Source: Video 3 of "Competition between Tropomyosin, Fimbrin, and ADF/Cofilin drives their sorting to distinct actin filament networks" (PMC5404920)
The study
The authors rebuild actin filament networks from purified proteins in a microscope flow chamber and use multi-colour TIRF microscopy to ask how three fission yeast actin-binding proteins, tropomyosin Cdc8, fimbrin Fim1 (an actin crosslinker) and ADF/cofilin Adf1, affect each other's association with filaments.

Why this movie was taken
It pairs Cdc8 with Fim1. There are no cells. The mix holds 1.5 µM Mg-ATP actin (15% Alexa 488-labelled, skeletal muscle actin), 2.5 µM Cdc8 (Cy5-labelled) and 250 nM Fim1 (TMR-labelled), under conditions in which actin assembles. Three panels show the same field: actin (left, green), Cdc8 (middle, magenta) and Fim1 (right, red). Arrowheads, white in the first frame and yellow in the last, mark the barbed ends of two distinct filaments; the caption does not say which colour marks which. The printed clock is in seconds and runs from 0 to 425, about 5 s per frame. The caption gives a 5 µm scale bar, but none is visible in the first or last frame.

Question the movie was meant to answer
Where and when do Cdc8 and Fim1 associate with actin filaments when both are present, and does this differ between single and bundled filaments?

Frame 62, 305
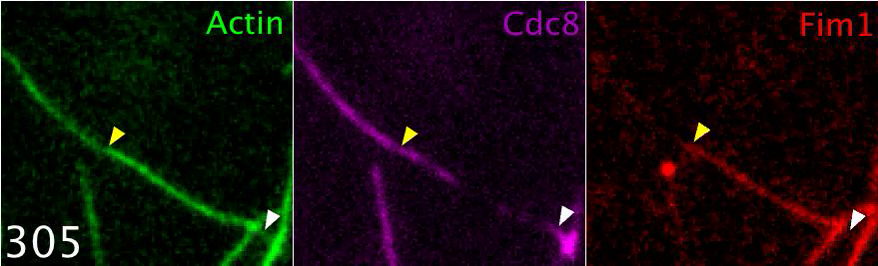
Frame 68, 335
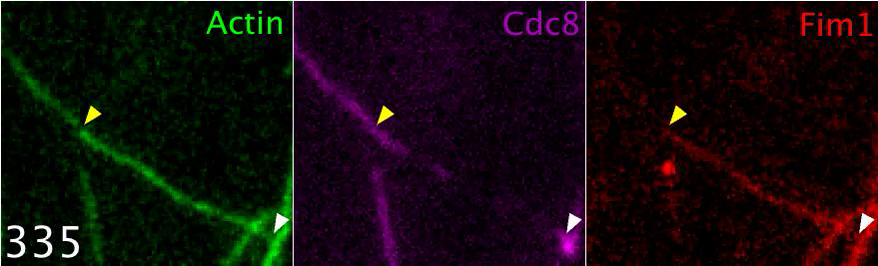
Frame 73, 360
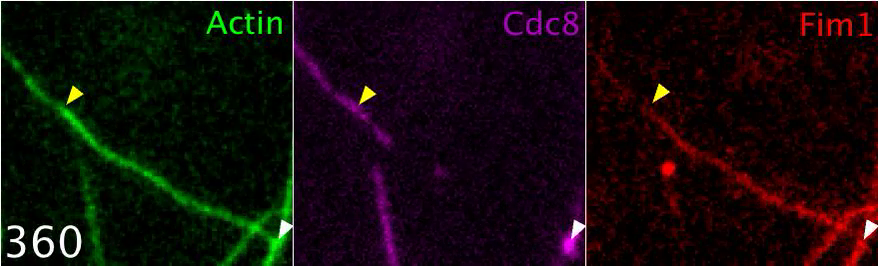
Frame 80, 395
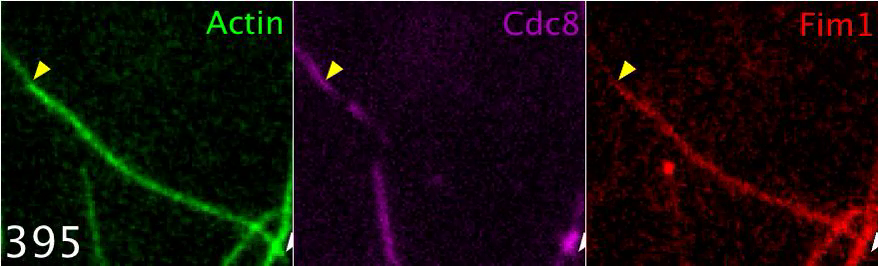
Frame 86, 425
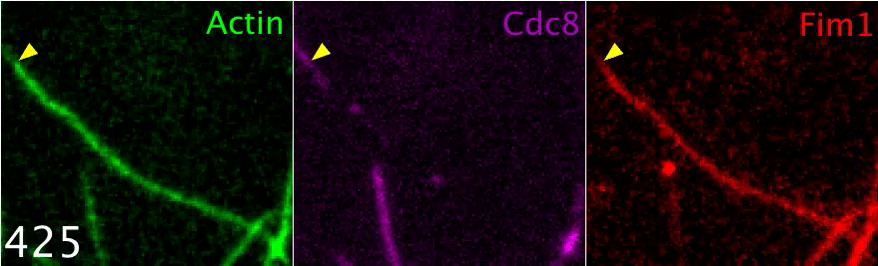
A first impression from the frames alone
Cdc8 loss is saltatory: the edge pins, then a stretch drops out, leaving a stationary island, and this repeats. In the frames, a break appears by clock 315 and leaves one island; the new edge then moves slowly and pauses again around 360–395 while a second gap opens closer to the yellow-marked tip by 380. Actin and Fim1 stay continuous through both gaps. A second gap on more recently paired actin argues against one steadily moving displacement front. Inference: rare local entry of Fim1 into a cable, followed by rapid loss of the short piece it isolates, would give this pattern. Break position could reflect coat density, cable joints hidden from this resolution, or the spacing of bridges along the twisted pair.

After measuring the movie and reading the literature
Tropomyosin leaves bundled actin in patches, leaving islands
In one bundle of two actin filaments zipped together by fimbrin, the tropomyosin coat opened at three separate places instead of peeling off as one front, leaving two slowly fading islands, a pattern already visible in the paper's own kymograph.

Tropomyosin Cdc8 coats a growing actin filament until a second filament meets it and fimbrin Fim1 zips the two together. The question was whether Cdc8 then leaves as one moving front or in jumps. The evidence is one bundle with three gaps; no other movie opened can repeat it, since Videos 1 and 2 lack Fim1 and Video 6 shows no continuous Cdc8 coat.

In that bundle Cdc8 leaves in patches. I traced the bundle in every frame and made kymographs of all three proteins. The coat's original inner edge stays near x 160-165 until about frame 62. A gap opens separately at x ~118-134, with loss beginning at frame 57, and isolates an island near x 145. The new edge retreats steadily to x 94 by frame 74, mostly holds there until frame 81, then moves to x 65 as the stretch behind it fades. Another gap opens at x ~38-50 around frames 76-77, leaving a second island at x 59. Actin and Fim1 stay bright through the gaps, and the unbundled filament keeps its Cdc8. Before the tip arrives, none of 394 sampled bin-frames is below a quarter of its starting value. The first island moves with the filament; for the second that test is undecided. The observation is real.

The proposed mechanism fares less well. Isolated pieces are not lost rapidly: the first island lasts over 100 s, though it loses 37 +/- 10% of its signal per 100 s. Loss at most positions is gradual (18 of 25 bins), and the edge moves steadily for part of the time, so 'saltatory' describes only some of the movement. I first thought gaps began as the second filament's tip passed, but only 7 of 30 bins fit and shifting the tip time fits as well. Gap positions were not significantly related to earlier Cdc8 brightness.

The best account is several local starting points of Cdc8 loss under bundling, then stripping from the exposed ends (inference; Fim1 entry was not seen directly). The source paper already says so: Figure 5E is a kymograph of this bundle and plots the edge, gaps and stationary streaks, and the text says Cdc8 is 'stripped' from 'a few initial dissociation points'. Tropomyosin loss from several points on single filaments after washout is described elsewhere (PMC6287813), and cooperative loss on Fim1 bundles again in 2019 (PMC6557641). What is left is a measured description of two fading islands in one bundle. I score it low.

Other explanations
(1) Lift-off or defocus: actin and Fim1 stay bright in the gaps, static filament steady; <3%. (2) Bleaching: same controls; <3%. (3) One steadily moving displacement front: does not explain gaps opening ahead of the edge (3 of 3); <5%, although the edge does move steadily for ~55 s. (4) Spots stuck to the glass: unlikely for island 1; not excluded for island 2; ~10% for the latter. (5) Islands are aggregates or denser (double-cable) stretches of the original coat: not excluded, ~25%. (6) Sequential loss of two cables: a half-level plateau at x 132 (94, 44, 7) but three levels best in only 6 of 25 bins; ~20%. (7) Gaps start as the second filament's tip passes: half-loss within 2 frames of the tip in 7 of 30 bins, near-complete loss in 1 of 30, and shifting the tip by +2 or +4 frames gives as many or more matches (10, 9), so no special timing is shown; ~15%. (8) Spacing set by bundle twist: untestable with three gaps.

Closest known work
Nearest: PMC5404920 (source; opened): same bundle, kymograph and multi-point stripping; what remains is only a measured description of edge pauses and island fading in that one bundle. PMC6557641 (2019; opened, text only, figures not visible to me): Cdc8 displaced cooperatively from Fim1 bundles, with kymographs (Fig. 8A). PMC6287813 (opened): Tpm1.1 strands on single filaments after washout dissociate from dissociation initiation points and end at final dissociation points; same geometry, no crosslinker. PMC11506546 (opened): Tpm isoform clusters; the passages read do not treat removal by a bundler.

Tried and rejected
Gap onset tied to tip passage: 7 of 30 bins within 2 frames, no excess over shifted tips; withdrawn. Island 1 as stable: peak is steady but integrated signal falls 37% per 100 s; withdrawn. Remaining Cdc8 predicted by pre-contact Cdc8: no (lag rho -0.23, p 0.27; circular-shift p 0.07-0.89). Two-cable loss as a rule: 6 of 25 bins. Bleaching, focus loss and duplicated frames: rejected. An off-path noise null returned NaN and was not used. Repeat in Video 6: no coat to break.

